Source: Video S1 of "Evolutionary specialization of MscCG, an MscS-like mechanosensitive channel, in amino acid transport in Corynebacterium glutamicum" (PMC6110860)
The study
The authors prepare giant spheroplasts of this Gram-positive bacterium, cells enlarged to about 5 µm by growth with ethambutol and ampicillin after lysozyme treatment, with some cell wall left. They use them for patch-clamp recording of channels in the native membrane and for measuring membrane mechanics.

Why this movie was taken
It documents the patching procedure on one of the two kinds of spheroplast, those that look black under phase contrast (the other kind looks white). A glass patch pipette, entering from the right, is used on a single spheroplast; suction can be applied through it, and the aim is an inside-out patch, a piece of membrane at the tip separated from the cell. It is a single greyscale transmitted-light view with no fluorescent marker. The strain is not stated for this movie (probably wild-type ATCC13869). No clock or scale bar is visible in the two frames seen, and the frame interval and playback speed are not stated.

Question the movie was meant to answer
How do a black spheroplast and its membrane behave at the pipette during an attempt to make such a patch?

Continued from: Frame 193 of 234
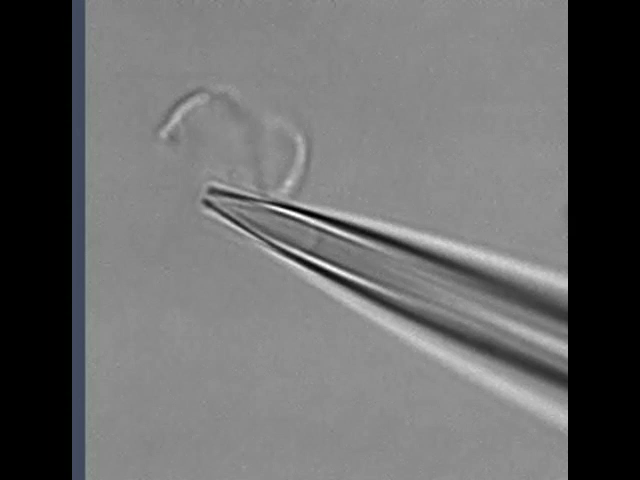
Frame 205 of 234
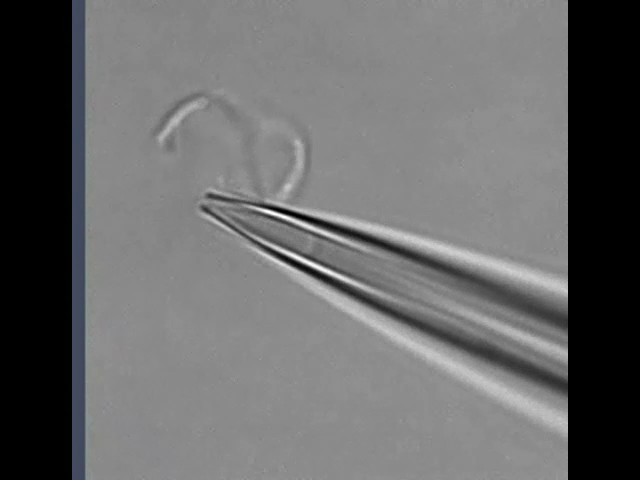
The torn spheroplast and its patch remain in the stable state they reached after excision. Shell, patch and pipette make the same small shift together, while the shell's free end and its contact with the flank keep their places relative to the tip. The remnant is therefore still held by the glass, with no sign of peeling, resealing or curling.

The patch's slow inward creep has nearly stopped: its cap changes contrast with focus but now holds about the depth it had gained. The pull of whatever suction remains is probably balanced again by membrane tension and adhesion to the glass.

The shell's inner edge is now clearer and sets off a rounded lobe beside the pipette. This fits the fold or oblique rim I suggested earlier, probably held in shape by residual wall, although the focus change prevents reading it as new bending. Faint material still lies beside the tip, so a thin bridge to the patch, or a resealed tongue, cannot be excluded.

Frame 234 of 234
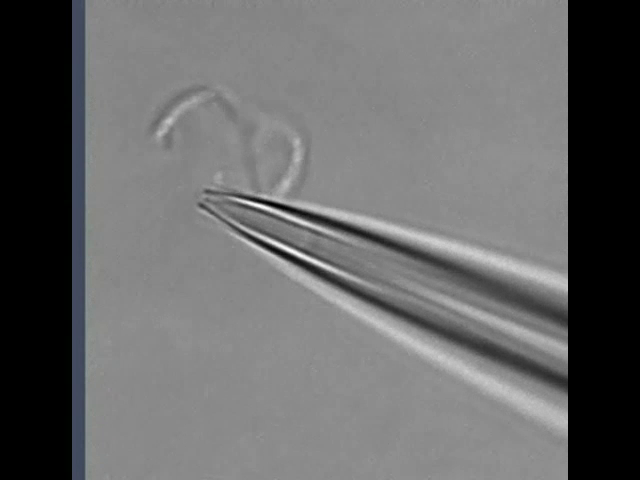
The torn spheroplast ends the movie with its hollow shell clinging to the pipette's flank and its patch still inside the bore. Shell and glass shift together slightly, without peeling or resealing. The glass edges break up for a moment at frame 225, probably another slight jolt, and neither shell nor patch is dislodged. The patch's cap fades with focus and appears to slip back toward the tip by about 5%, giving up most of its last inward creep, as it would if the suction eased; the fading makes this less certain than the earlier movements.

The strip at the free end now runs almost unbroken into the inner edge that reaches the pipette. This supports one continuous, folded or obliquely viewed sheet, probably stiffened by residual wall, although focus contributes to the clearer view.

Overall, this black spheroplast's envelope yielded a long tongue, moved partly reversibly along the glass, survived several probable jolts, then tore open at the last of them, leaving the aspirated membrane behind. An inside-out patch is the likeliest outcome, but material persists beside the tip, so a thin bridge or resealed tongue remains possible. Neither seal quality nor channel activity can be judged without electrical recording.

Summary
Ethambutol, ampicillin and lysozyme leave this *C. glutamicum* cell as a giant round spheroplast: plasma membrane backed by some residual wall. Pipette suction replaces turgor as the source of membrane tension. With no clock or stated interval, times are frame numbers; many frames repeat the one before.

At frame 1 a tongue of envelope already lies in the bore, and the pipette tip probably lies about a quarter of a cell diameter within the body's outline. Measured from that tip, the tongue lengthens by roughly 30% by frame 75, slips back by about a seventh through 76–86, re-advances until 94 and retreats by about an eighth by 106. The abrupt reversals at 76 and 87 move the body's rim too, as switched suction would. Cell and glass are then probably jolted several times (107–108, 111, 114, 118, 120). The body stays closed through 119. By 121 it has torn open and probably lost its cytoplasm. The shell then clings to the glass until 234. The cap keeps its depth until about 175, creeps in by about 7% by 205 and slips most of the way back by 234, where it is very faint.

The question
The movie answers partly. It clearly shows that the envelope can be drawn far into the pipette without visible rupture (1–75), moves partly reversibly (76–106), and survives repeated jolts until a sudden break (119–121). The body does not detach as a closed cell: it tears into an open shell, and a cap remains in the bore (121–234).

An inside-out patch, which the authors' title for the movie gives as the aim, is therefore likely but unproven. Material near the tip could bridge shell and patch, the tongue could have resealed, and the final cap is barely visible. Suction was not recorded, the cause of the break is inferred, and seal quality and channel activity need electrical recording. One cell cannot show what is typical. In the authors' movie of a white spheroplast, the body shrinks far more as its tongue fills the pipette and divides into separate compartments, while this black body hardly shrinks; but suction there is unknown too.

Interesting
1. The torn envelope stays open and spans about 1.7 times the intact cell's width (175, 234). It has probably opened out as a stiff sheet, instead of resealing like a fluid bilayer. I am confident of the opening, moderately so of residual wall as the cause. Label wall and membrane, then repeat after more lysozyme.

2. The tongue retreats twice, each time by about an eighth to a seventh, and the first retreat begins and ends in abrupt steps shared with the body. This fits eased suction better than slow recoil. The movement is clear, its cause moderately so. Other work found this species' spheroplast membrane much softer than that of *E. coli* (PMC7835871). Apply measured pressure steps and compare recovery with different amounts of wall remaining.

3. The remnant holds the pipette's outer flank, and the tip had lain inside the body's outline. Envelope may have wrapped and adhered outside the glass, so the break need not have occurred at the tip. Confidence is moderate for wrapping and low for the break site. Image membrane dye by confocal microscopy during excision, with current recording, and compare coated pipettes.

